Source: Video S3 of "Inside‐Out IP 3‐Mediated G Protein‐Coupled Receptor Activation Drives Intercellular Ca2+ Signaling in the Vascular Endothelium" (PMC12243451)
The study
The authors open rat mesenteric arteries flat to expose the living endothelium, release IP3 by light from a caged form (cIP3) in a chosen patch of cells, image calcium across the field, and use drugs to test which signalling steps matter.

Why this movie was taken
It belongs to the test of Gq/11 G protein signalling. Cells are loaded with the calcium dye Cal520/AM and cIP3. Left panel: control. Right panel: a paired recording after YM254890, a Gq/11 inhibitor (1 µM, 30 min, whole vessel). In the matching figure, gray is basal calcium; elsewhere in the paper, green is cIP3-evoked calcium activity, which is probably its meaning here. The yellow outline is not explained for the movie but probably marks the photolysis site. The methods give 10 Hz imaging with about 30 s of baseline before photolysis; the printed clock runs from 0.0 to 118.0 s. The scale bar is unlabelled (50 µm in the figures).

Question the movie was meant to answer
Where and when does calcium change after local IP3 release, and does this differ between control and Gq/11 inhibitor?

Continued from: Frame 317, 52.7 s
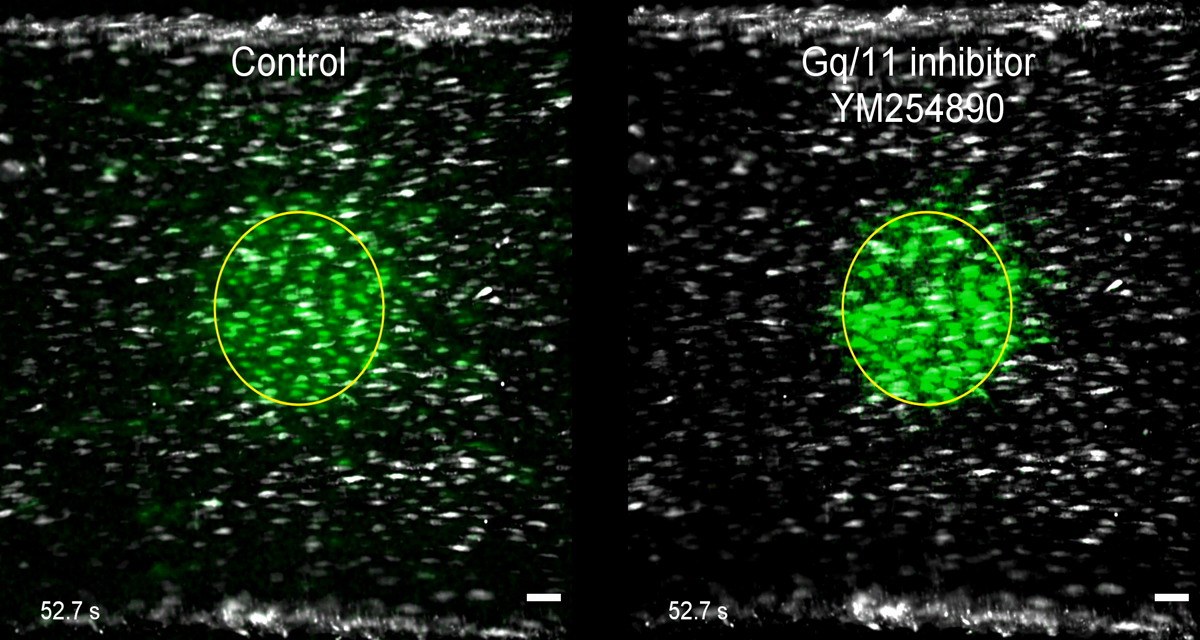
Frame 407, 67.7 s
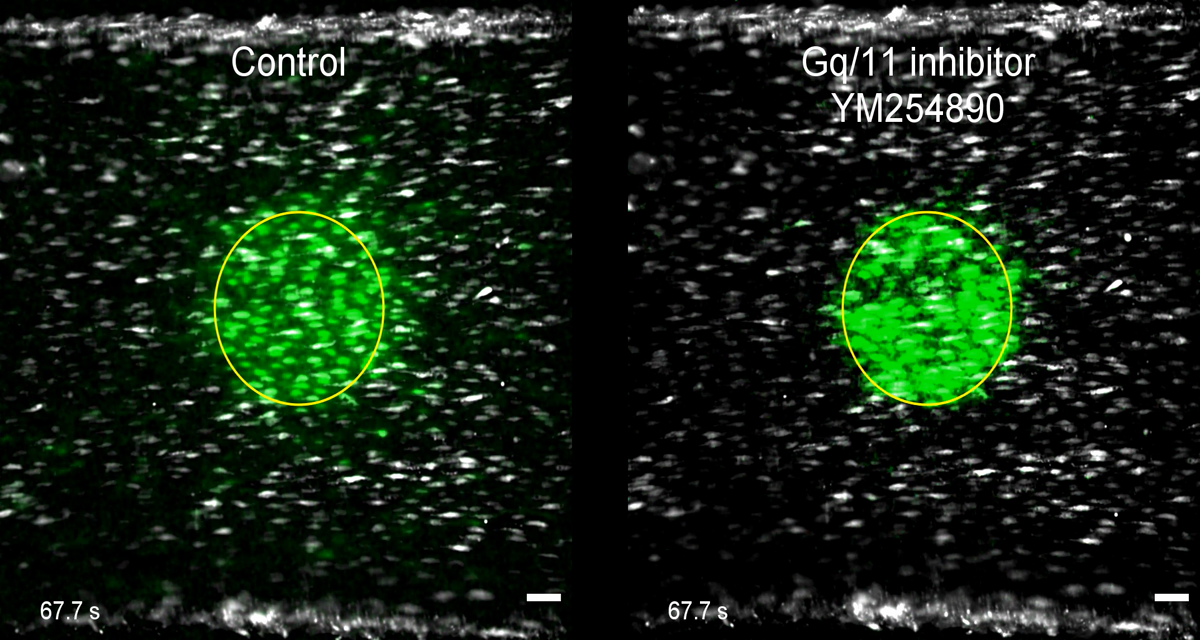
The photolysed endothelial cells hold raised calcium and even strengthen their response more than 37 s after uncaging, without a further long-range wave. In control, most target cells become gradually brighter and border cells within about 50 µm brighten faintly together again near 57-59 s, while the distant field falls to sparse, brief single-cell events that are still commoner than before uncaging. A slow local rise thus recruits no wide wave, supporting the idea that long-range spread depends on the abrupt onset. Desensitised Gq/11-coupled receptors or an exhausted messenger supply could also explain this.

Under YM254890, many gaps in the patch fill, mainly from about 60 s, although one off-centre cluster, which responded at the onset and rebounded at 35 s, stays dim. Because both patches strengthen, this phase probably does not need Gq/11; store-operated calcium entry or slowly metabolised IP3 could drive it, though saturation prevents comparing its size. Only a few inhibitor-treated cells just beyond the outline flicker, so spread stays confined.

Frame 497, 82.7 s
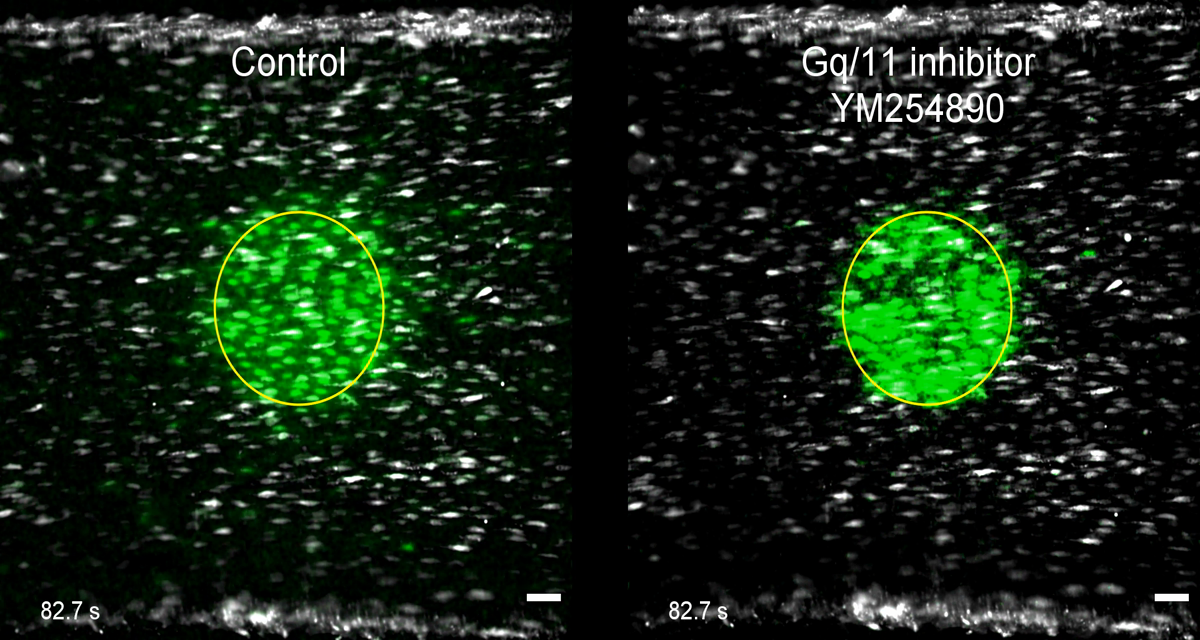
The endothelium is holding a nearly steady state about 53 s after IP3 release, with no renewed spread in either condition. In control, the photolysed cells keep raised calcium but their slow strengthening levels off, suggesting that calcium supply and removal now roughly balance. Stores are finite and plasma-membrane pumps export calcium, so a plateau this long probably needs calcium entry, perhaps store-operated. A direct effect of the flash is less likely, since identical flashes without caged IP3 evoked no calcium response in this endothelium (PMC6341391). Beyond the dim fringe, scattered single cells fire weakly and briefly, several times as often as at baseline, so the surrounding layer stays more excitable, perhaps through lingering messenger or IP3.

Under YM254890 the patch also persists, with the off-centre cluster still dim, so maintenance does not visibly depend on Gq/11. A few cells away from it flash alone: one activates near 70.0 s and it, or a close neighbour, again at 82.7 s. Recurrence at one spot without a wave fits locally high sensitivity, rather than a signal relayed from the patch.

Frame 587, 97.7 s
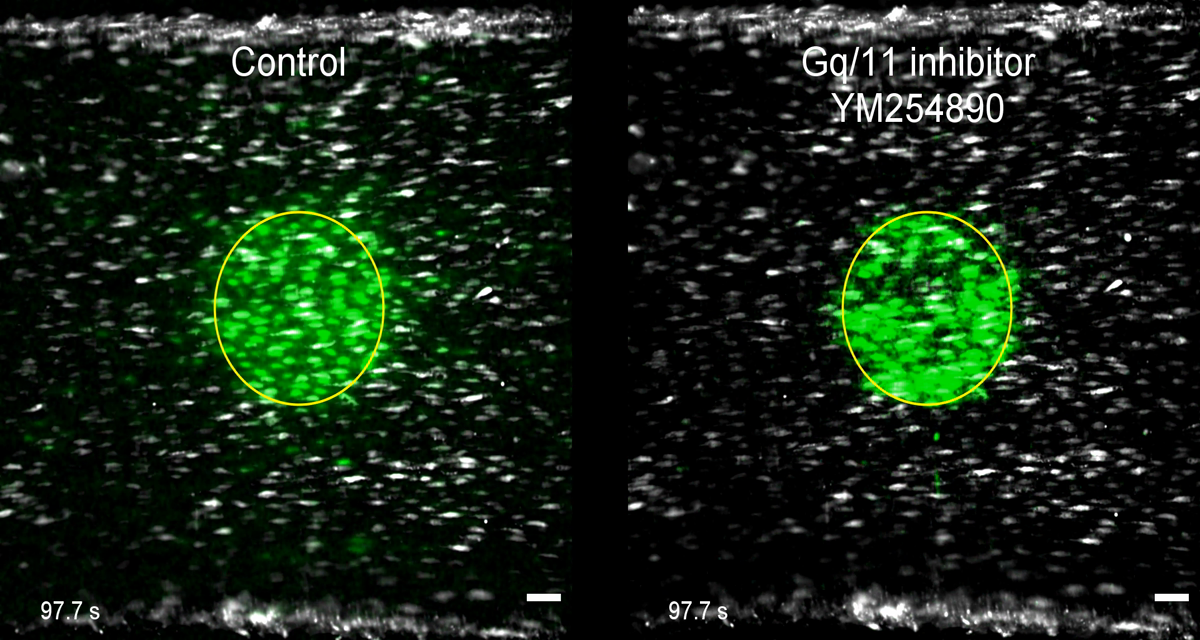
The photolysed endothelium is still holding raised calcium 68 s after IP3 release, but under YM254890 the response is slowly weakening. The signal there starts to fall at about 85 s and dark gaps widen gradually, around the dim cluster and then through the rest of the patch, so individual cells stand out again. Calcium removal is probably edging ahead of release and entry, though earlier dips here reversed. The control patch stays close to its plateau. Gq/11 might therefore help sustain the late response, but the two displays differ too much to show this.

Outside the patches, control cells still fire singly and briefly, including one bright cell a short distance away, with no wave. Under YM254890, a thin streak appears by 90.0 s and persists, lying across the endothelial axis. Smooth muscle cells run in that direction beneath the endothelium, so it may be one of them with raised calcium rather than a relayed endothelial response. A small spot nearer the patch, in line with the streak, has only just appeared at 97.7 s.

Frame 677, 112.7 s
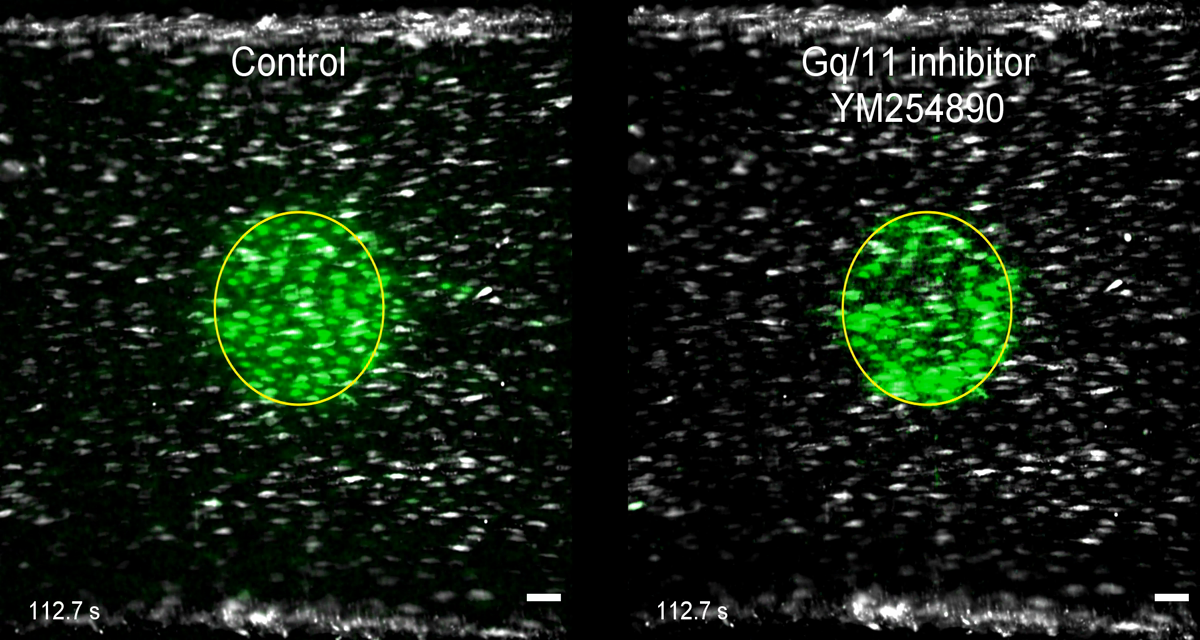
The target cells under YM254890 are slowly losing their calcium rise, 83 s after IP3 release. The gaps keep widening without the rebounds seen earlier, spreading from around the dim cluster so that more cells stand apart, while the side opposite the cluster stays most active. This steady, uneven decline supports calcium removal outpacing supply, with cells probably differing in remaining IP3, calcium entry or pump activity; dye bleaching could contribute. The control patch holds its plateau while the fringe just around it dims by about a fifth over this interval, so the response there is becoming still more local. Whether Gq/11 explains the difference between the patches remains open.

Beyond the patches, control cells fire singly, including a few close together just outside the target at 112.7 s, and no wave follows. Under YM254890, isolated cells also flash. One far from the patch, active from about 108 s, is the cell that fired alone near 35-38 s, so it is probably excitable on its own account. The small spot stays visible for about 15 s, and the streak fades more slowly. Their alignment suggests one underlying structure, possibly a smooth muscle cell, though this is unproven.

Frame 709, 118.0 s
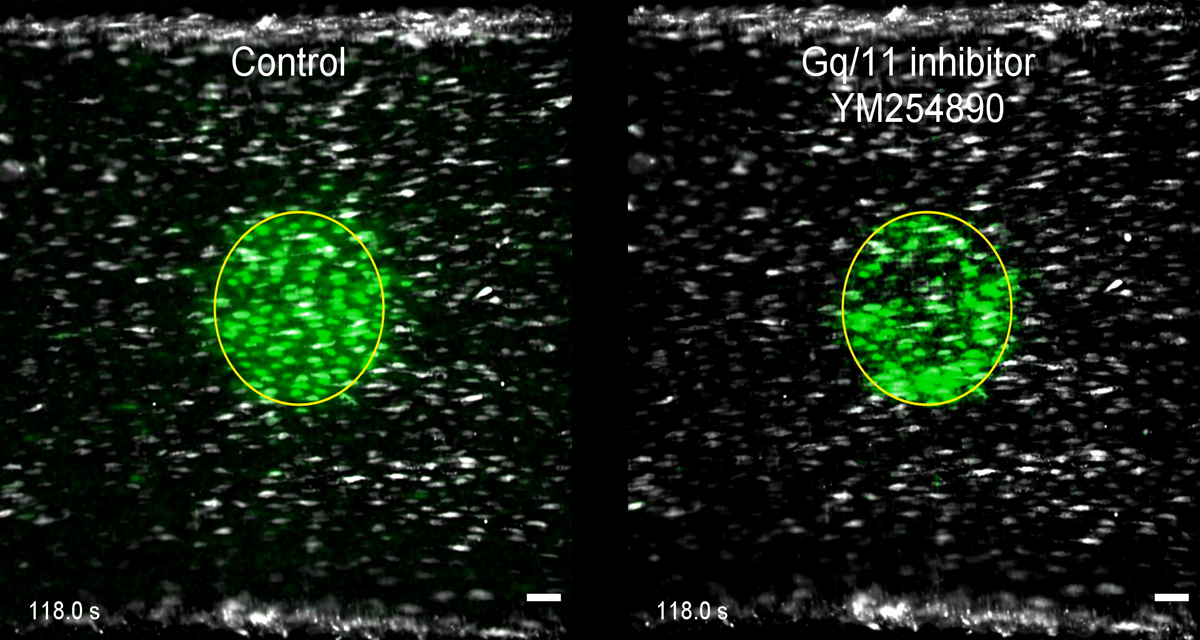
The endothelium ends the recording with its calcium response confined to the photolysed patch, 88 s after IP3 release. Under YM254890 the target cells keep losing signal: gaps around the dim cluster widen and reach further into the patch, with no rebound, so calcium removal probably still exceeds supply. The distant cell active earlier goes quiet without recruiting neighbours. In control the patch holds its plateau; the few cells firing together beside it fade within seconds, while others along its border brighten weakly, and no wave follows.

Overall, IP3 release starts calcium rises in both conditions, but only control relays them widely, in a strong first wave and a weaker second one some 7-10 s later. This fits a relay in which neighbours use Gq/11 to make new IP3, perhaps after receptor activation by ATP. With the inhibitor present, whatever passes between cells, gap junctions included, reaches only a few cells beyond the border. The same field was probably photolysed twice; repeated uncaging gave reproducible responses within the photolysis spot in earlier work (PMC9328419), which makes run-down there less likely but does not test the spread. The unequal displays leave the late difference unresolved.

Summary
Arterial endothelial cells store calcium in the endoplasmic reticulum and release it through IP3 receptors. Gq/11-coupled receptors normally make the IP3; uncaging bypasses that step. Until 29.7 s, both layers showed only isolated single-cell events. At 30.0 s the outlined patch responded almost in unison in both conditions, so stores and IP3 receptors still worked with YM254890. In control, neighbours activated outward from 30.0 to about 36 s in a weakening wave that slowed from about 45 to 15 µm/s. From about 36 to 43 s many of the same cells fired again, in a second, weaker outward wave reaching roughly 100 µm. With the inhibitor, recruitment stopped in a fringe a few cells deep by about 36 s, then retreated. Target cells stayed active in both conditions but dimmed by 35-40% to a trough near 41-46 s, then strengthened until about 75-85 s. Control stayed near its plateau to 118.0 s, whereas the inhibitor patch lost signal from about 85 s. Calcium entry or lingering IP3 probably sustained these late rises.

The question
The movie answers partly: where and when calcium changes is clear, but Gq/11's role rests on one pair. At 30.0 s calcium rises in the target in both conditions. By 35.0 s control responders lie roughly 150-200 µm beyond the outline, against at most about 80-100 µm with inhibitor, if the bar is 50 µm. Counting only strong signals in control, its first wave still reaches about 120-130 µm, against 60-70 µm with inhibitor, so display contrast alone is unlikely to explain the difference. Frames at 30.7 and 35.0 s show this best. Gq/11 thus appears to support long-range spread but not the local response. Short-range spread is reduced rather than absent. Unequal displays and the lack of a repeat-photolysis control here limit the conclusion. Repeat uncaging was reproducible within the photolysis spot in earlier work (PMC9328419), but that does not test the spread. The late difference is unresolved.

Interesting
First, control neighbours fire in two outward waves 7-10 s apart, the second while target calcium is falling; nearly all second-wave cells beyond the border had fired in the first. Their own IP3-receptor recovery may time the repeat, or messenger may be released again. The second wave is clear; its cause is uncertain. The later slow rise in the target starts no wide wave, so long-range spread may need an abrupt onset. Slow or repeated uncaging, with an extracellular ATP sensor, could separate these.

Second, some inhibitor-treated target cells dim by 32-33 s, recover by 35 s and brighten again near 42 s and weakly near 50 s. Oscillation therefore seems possible without Gq/11, through store refilling, IP3-receptor recovery or calcium entry. I am fairly sure of the first dip, less of the rhythm or cause. Unsaturated single-cell traces with SERCA or calcium-entry blockers would help.

Third, the resting layer looks quieter under YM254890, although some cells still fire, and two isolated cells fire again later in the recording without a wave leading to them. After uncaging, distant control cells fire several times as often as at baseline, even at 118.0 s. Tonic Gq/11 activity may supply resting IP3, and lingering messenger may raise it. Confidence is low, given few events and unequal backgrounds. Longer baselines with vehicle controls and identical thresholds would test it.

